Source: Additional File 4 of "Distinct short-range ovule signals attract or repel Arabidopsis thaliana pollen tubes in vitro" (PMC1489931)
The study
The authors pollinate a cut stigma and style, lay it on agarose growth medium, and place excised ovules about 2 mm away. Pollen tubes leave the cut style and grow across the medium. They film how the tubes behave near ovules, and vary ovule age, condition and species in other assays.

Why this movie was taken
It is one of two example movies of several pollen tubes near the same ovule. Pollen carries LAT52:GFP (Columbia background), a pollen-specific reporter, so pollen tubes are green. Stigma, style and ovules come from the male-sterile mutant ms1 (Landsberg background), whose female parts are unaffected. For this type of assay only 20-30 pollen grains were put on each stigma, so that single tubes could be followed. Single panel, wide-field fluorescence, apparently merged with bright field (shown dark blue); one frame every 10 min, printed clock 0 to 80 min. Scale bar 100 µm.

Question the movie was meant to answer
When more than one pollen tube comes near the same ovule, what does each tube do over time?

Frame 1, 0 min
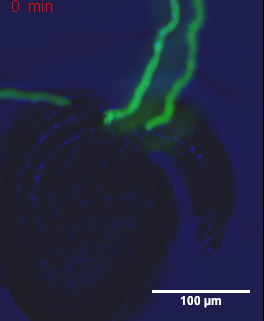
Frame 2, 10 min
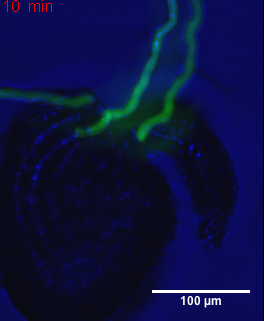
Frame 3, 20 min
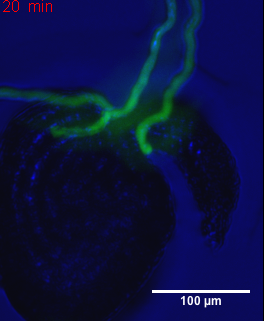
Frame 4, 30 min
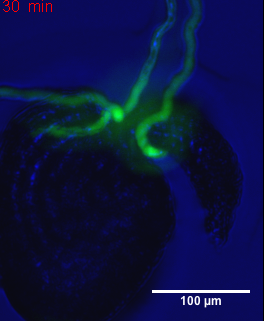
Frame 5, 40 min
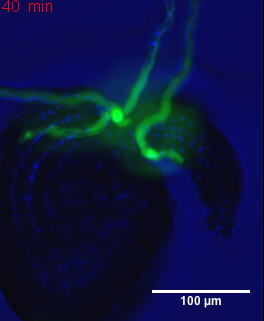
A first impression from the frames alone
Rivals are diverted at different times and distances: one veers off while the other still reaches the entry point. Frames: the second tube, about 40 µm behind at 0 min, has swung off by 10 min as the first tube enters. The third tube keeps approaching and turns inward to the entry point at 20 min, then passes over it and leaves by 40-50 min. Both diversions precede the diffuse GFP patch at 70 min. Inference: a single long-range off-switch at entry does not easily explain the sequence. A local or delayed repulsion, a decaying attractant near the opening, or different surface contacts for each tube would fit better. From other work, ovules usually admit one tube, but the spatial shape of the early block is less clear. There is one ovule and no unoccupied control.

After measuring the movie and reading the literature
Two late pollen tubes miss the opening differently
After one pollen tube entered an ovule, one rival about 40 µm away curved off while another kept coming to within about 10 µm of the opening before growing past it; the paper describes both outcomes, and its movies cannot show why the two differed.

An Arabidopsis ovule normally takes in one pollen tube. The first reader noted that here the two losing tubes are turned at different times and distances. The tracks agree. The first tube is at the notch at 0 min and about 33 µm inside at 10 min. The second tube, 43 µm from that notch, gains 2 µm by 10 min and then moves steadily away. The third, also 43 µm away but on the other side, closes to 24 µm at 10 min and 10 µm at 20 min, crosses the first tube slowly and leaves by 40-50 min. The patch inside the ovule appears only at 70 min.

Two limits belong with this. The second tube was already 27-48° off the entry bearing before the movie began, and its retreat is secure only from 10-20 min. The joint near/far statement survives 73% of reruns with 8 px error in the entry position, but only 46% with 15 px.

The tests that would settle the cause cannot be run here: unoccupied ovules with matched approaches, 3D paths, faster sampling, mutants. What can be counted is two ovules and four rivals. None of the four entered, and three of four came within about 15 µm first. In the other ovule the two closest approaches came about two hours after entry. In 2 of 2 ovules the nearer rival kept approaching while the farther did not. I therefore favour refusal at or near the opening, with routes shaped by heading and surfaces, at only 45%.

One measurement goes clearly against the surface part. In the other movie the farther rival turned off while 25-43 µm from the ovule edge, in open medium, so contact did not turn it. Only tube 2 here follows an edge. That turn supports the paper's diffusible repellent (35%), though it lies beyond its reported 27 ± 22 µm, and the same tube later came straight back toward the mouth. Ordinary misses also remain possible: about half of approached virgin ovules are not targeted, and one lone tube in the overview movie curved along an unoccupied ovule.

The reader's inference holds only in its negative half. A single, instantly felt long-range switch fits poorly, but the paper proposes a short-range one. The alternatives offered cannot be told apart.

The outcome is published: the legend for this file says one tube turned away, the other skipped the micropyle, grew over the successful tube and stalled, before discharge, and Fig. 3i-p shows it. Later in vivo work describes an early incomplete block and a later stronger one. Only the distance comparison is unreported, and it is too small to carry a new claim.

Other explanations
(a) The source's diffusible short-range repellent (27 ± 22 µm, from about 10 min) with variable response or lag: about 35%. For: 61 measured turns; the S3 turn in open medium; tube 3 slows and turns after 20 min. Against: in both ovules the nearer rival kept approaching while the farther did not; S3's farther rival later closed 38 µm in 20 min. In this movie the near/far order holds in about 85% of reruns with 8 px error (70% at 15 px), so it is not decisive. S3's 62-68 µm is beyond the reported mean plus one SD.
(b) Attractant lost or decaying: about 10%. For: tube 2 drifts off; fertilized ovules get 0/122 entries. Against: S3 rivals head straight for the mouth at 130-150 min (4-10° off).
(c) Ordinary misses: about 10%, not excluded for tube 2. About half of approached virgin ovules are not targeted. In S1, 2 of 2 non-entering tubes ended near unoccupied ovules, one after curving along the ovule's edge. Against: no second entry at any approached targeted ovule in the source.
(d) One long-range switch felt at once: disfavoured, but not proposed by the source.
(e) Artefact: drift and splices excluded; 2D projection is not.

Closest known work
PMC1489931 (opened, source; nearest): same movie, both outcomes, repulsion before discharge. It pools distances and argues for a diffusible repellent. Left as new: only the per-rival distance comparison. PMC11169409 (passages opened): in the pistil, the block on the funiculus is incomplete for about 45 min after the first tube and stronger later. Same idea of a staged, leaky block; differs in site and in vivo setting. PMC2844068 (passages opened): same kind of assay, directed plus random turning and persistence of heading; no analysis of rivals after entry. PMC11377618 (JAGGER; search result only): mutants attracting several tubes.

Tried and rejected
Drift, repeated frames and display change: rejected as causes. Contact guidance as the general cause of early turns: fits tube 2 here, fails for S3's farther rival. My first report called the near/far order robust after moving the source to fixed points; random error shows it is only moderately so. The tube 2 10-20 min angle interval wraps at 180° and was not used; retreat distance was used instead. S1 as virgin control: two tubes, too few for a rate. S3's last step of the nearer rival (125°, 16-177°) is uninformative. Searches found no closer paper.

